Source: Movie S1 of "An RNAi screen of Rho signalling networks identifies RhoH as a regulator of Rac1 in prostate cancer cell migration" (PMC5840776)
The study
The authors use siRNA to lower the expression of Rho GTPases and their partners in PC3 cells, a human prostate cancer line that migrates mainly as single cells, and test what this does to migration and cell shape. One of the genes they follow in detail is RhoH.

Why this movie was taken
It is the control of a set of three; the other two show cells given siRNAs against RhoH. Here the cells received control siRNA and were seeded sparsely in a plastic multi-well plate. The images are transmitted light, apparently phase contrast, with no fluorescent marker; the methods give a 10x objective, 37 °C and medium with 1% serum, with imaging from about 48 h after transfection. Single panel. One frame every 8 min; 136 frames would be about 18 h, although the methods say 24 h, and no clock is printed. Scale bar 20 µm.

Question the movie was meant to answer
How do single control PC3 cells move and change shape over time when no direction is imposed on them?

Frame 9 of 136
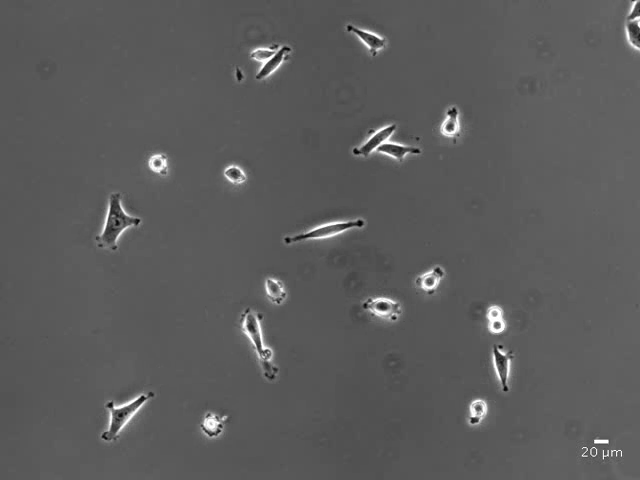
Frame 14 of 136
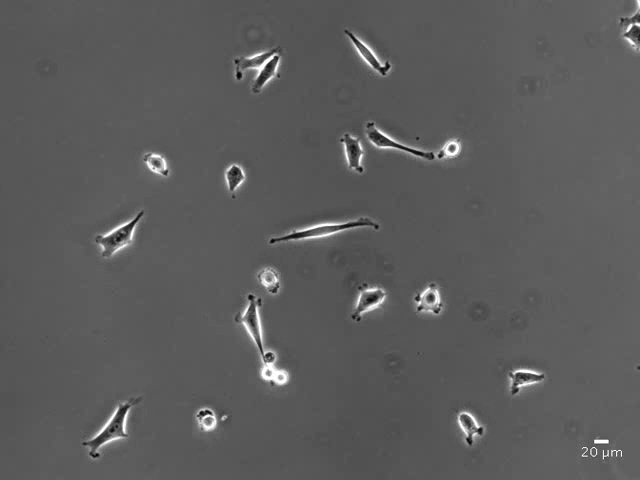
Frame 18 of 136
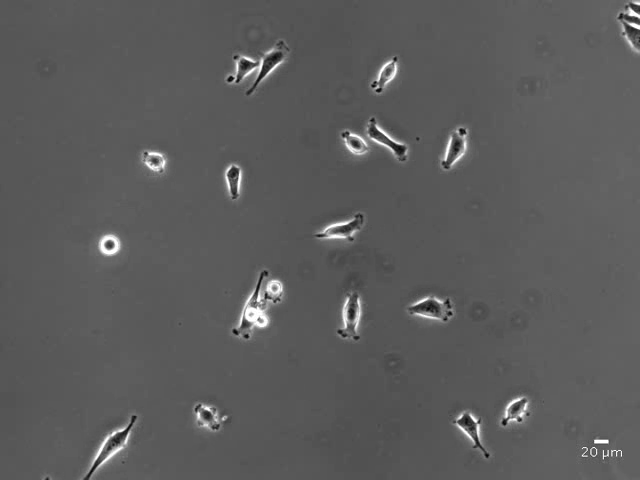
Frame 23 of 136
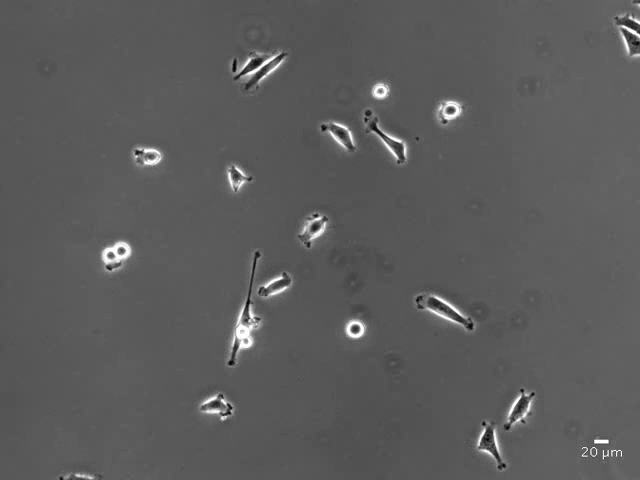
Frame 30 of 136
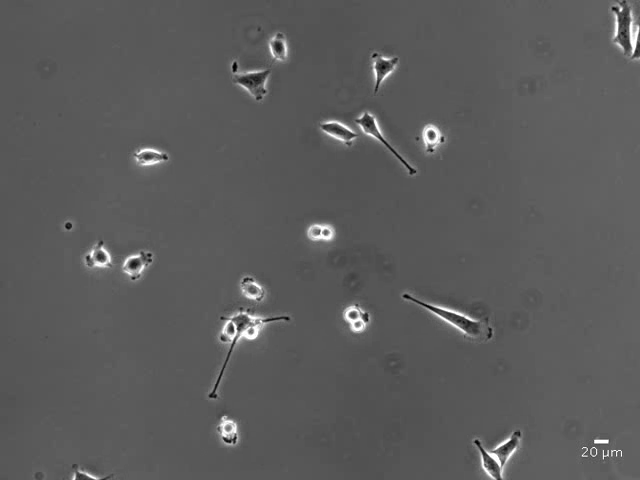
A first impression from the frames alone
Detached cells drift the same way throughout the movie, so a steady flow or convection is present in a supposedly undirected assay. The doublet in frames 8 to 12, the spheres in frames 66 to 70 and 78 to 82, the upper sphere and doublet in frames 117 to 124 and a small body in frames 127 to 136 all move toward the left and slightly downward, some by tens of micrometres per 8 min. The notes mention flow but not that its direction is shared over about 17 h. The background says no direction is imposed. Sustained fluid motion could skew secreted cues, bias which weakly attached cells are lost and place daughters downstream. Whether it biases attached cells is unknown.

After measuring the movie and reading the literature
Loose cells all drift one way per dish
Cells and debris that come loose from the plastic are carried mostly in one direction for the whole recording, probably by slow movement of the medium, and in two clear cases a dividing cell was carried about 400 micrometres before its daughters settled, while attached cells show no bias that could be measured.

What cannot be tested comes first. The movies have no tracer beads, temperature record, focus series or fast imaging, so the cause of the drift remains inferred. A push at each stage visit would look like continuous flow at one image per 8 min.

The drift itself is there. In the control field 16 of 19 loose bodies went left and down, including 7 of 7 intact cells or pairs by net displacement. A search blind to direction found 42 linked motions against about 2.6 in shuffled frames, and 38 of the 42 pointed left and down. Three small objects went elsewhere, one probably mislinked, and some single steps run the other way, so the first reader's "every" is too strong. Median speed is 62 um per 8 min, with single steps up to about 207. The axis wobbles by about 40 degrees over the recording.

This is not image drift: a fixed speck stays within about a pixel over 96 frames. The background rings are no test, because they belong to the optics.

Both RhoH-depleted fields also drift, in 29 of 32 and 40 of 42 objects, but up-left and up. In one of them two bodies passed nearly the same place three frames apart on courses about 40 degrees apart. That is a single pair, but with the differing fields it favours moving medium over one tilted plate. Convection in an open heated well is the likeliest cause, and stage-driven sloshing the main rival; the Methods name a motorised stage.

Two of the seven intact bodies show a full sequence. One cell rounds at frame 65, is released about frame 67, first shifts down and right, divides in transit by frame 69 and settles beside another cell about 380 um away, where the group spreads from frame 73. Another rounds at frame 117, stays put for two intervals, divides as it is carried off at frame 120, and its daughters settle about 425 um away and spread by frame 131. Release around division followed by reattachment is known in other cancer lines (PMC8124513).

Bias of attached cells was tested and not found: 0.44 um/h along the flow, interval -2.06 to 2.82, with an injected 3 um/h recovered. Rounder cells gave 3.4 um/h, interval -0.5 to 7.5, so a small effect on weakly attached cells is not excluded. Skewed secreted cues are untested.

The paper does not report drift, its Fig. 5 tracks contain no such runs, and its handling of loose cells is unstated. This is a real but ordinary assay condition, useful as a caution.

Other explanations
1. Repeated kicks from the motorised stage, rectified into one net direction (about 0.25; a form of fluid motion). For: a Prior stage is named, and multi-position scanning is likely (inference). Against: it must give a stable but different direction per field. Cannot be tested at 8 min.
2. Rolling down a tilt or local well-bottom curvature (about 0.12). For: about 1 degree would give similar speed (my estimate). Against: directions differ between fields, bodies of different size move alike, two courses coexist at one place (one pair). Different plates or curvature would weaken the first point.
3. Image or stage drift (<0.01): fixed speck and attached cells stay put.
4. Chance or reader selection (<0.01): shuffles.
5. Active migration of rounded cells (<0.01): up to 207 um per 8 min, debris included.

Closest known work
Nearest opened paper: PMC8124513. In C33a and SW620 cells, most floating cells arise during or just after division and can reattach. Same: release around division and re-settling. Differs: other cell lines; passages read give no shared direction or distance. Left as new: only the measured one-way transport of released PC3 bodies in these three fields.
PMC5840776 (source, opened): same movies, drift not reported.
PMC11057410 (abstract only): myeloma cell detachment in co-culture.
PMC11355451 (abstract only): stage-drift alignment, not fluid.
Convection in open heated wells is established knowledge; my searches found no open paper measuring it in a migration assay.

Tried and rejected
First blob tracker too insensitive (5 quadruplets in control; siRhoH-1 near noise). Whole-frame phase correlation failed because cells moved. Background-ring shift of zero rejected as evidence about the plate: the same rings recur in all three movies (correlation 0.22-0.25, about 0 when shifted 15 px), so they lie in the optics. One hand point in a check (frame 68) was wrong and is corrected from a check.
Against a clean null for attached cells: the brighter, rounder half drifts +3.37 um/h along the flow (CI -0.51 to 7.45) and the spread half -1.96 (CI -5.21 to 0.41). Both include zero, but a bias of weakly attached cells up to about 7 um/h is not excluded. The tracker rejects jumps over about 20 um, so it cannot see release itself. Release rates in control and siRhoH not compared: too few events, and most loose siRhoH objects look like debris.

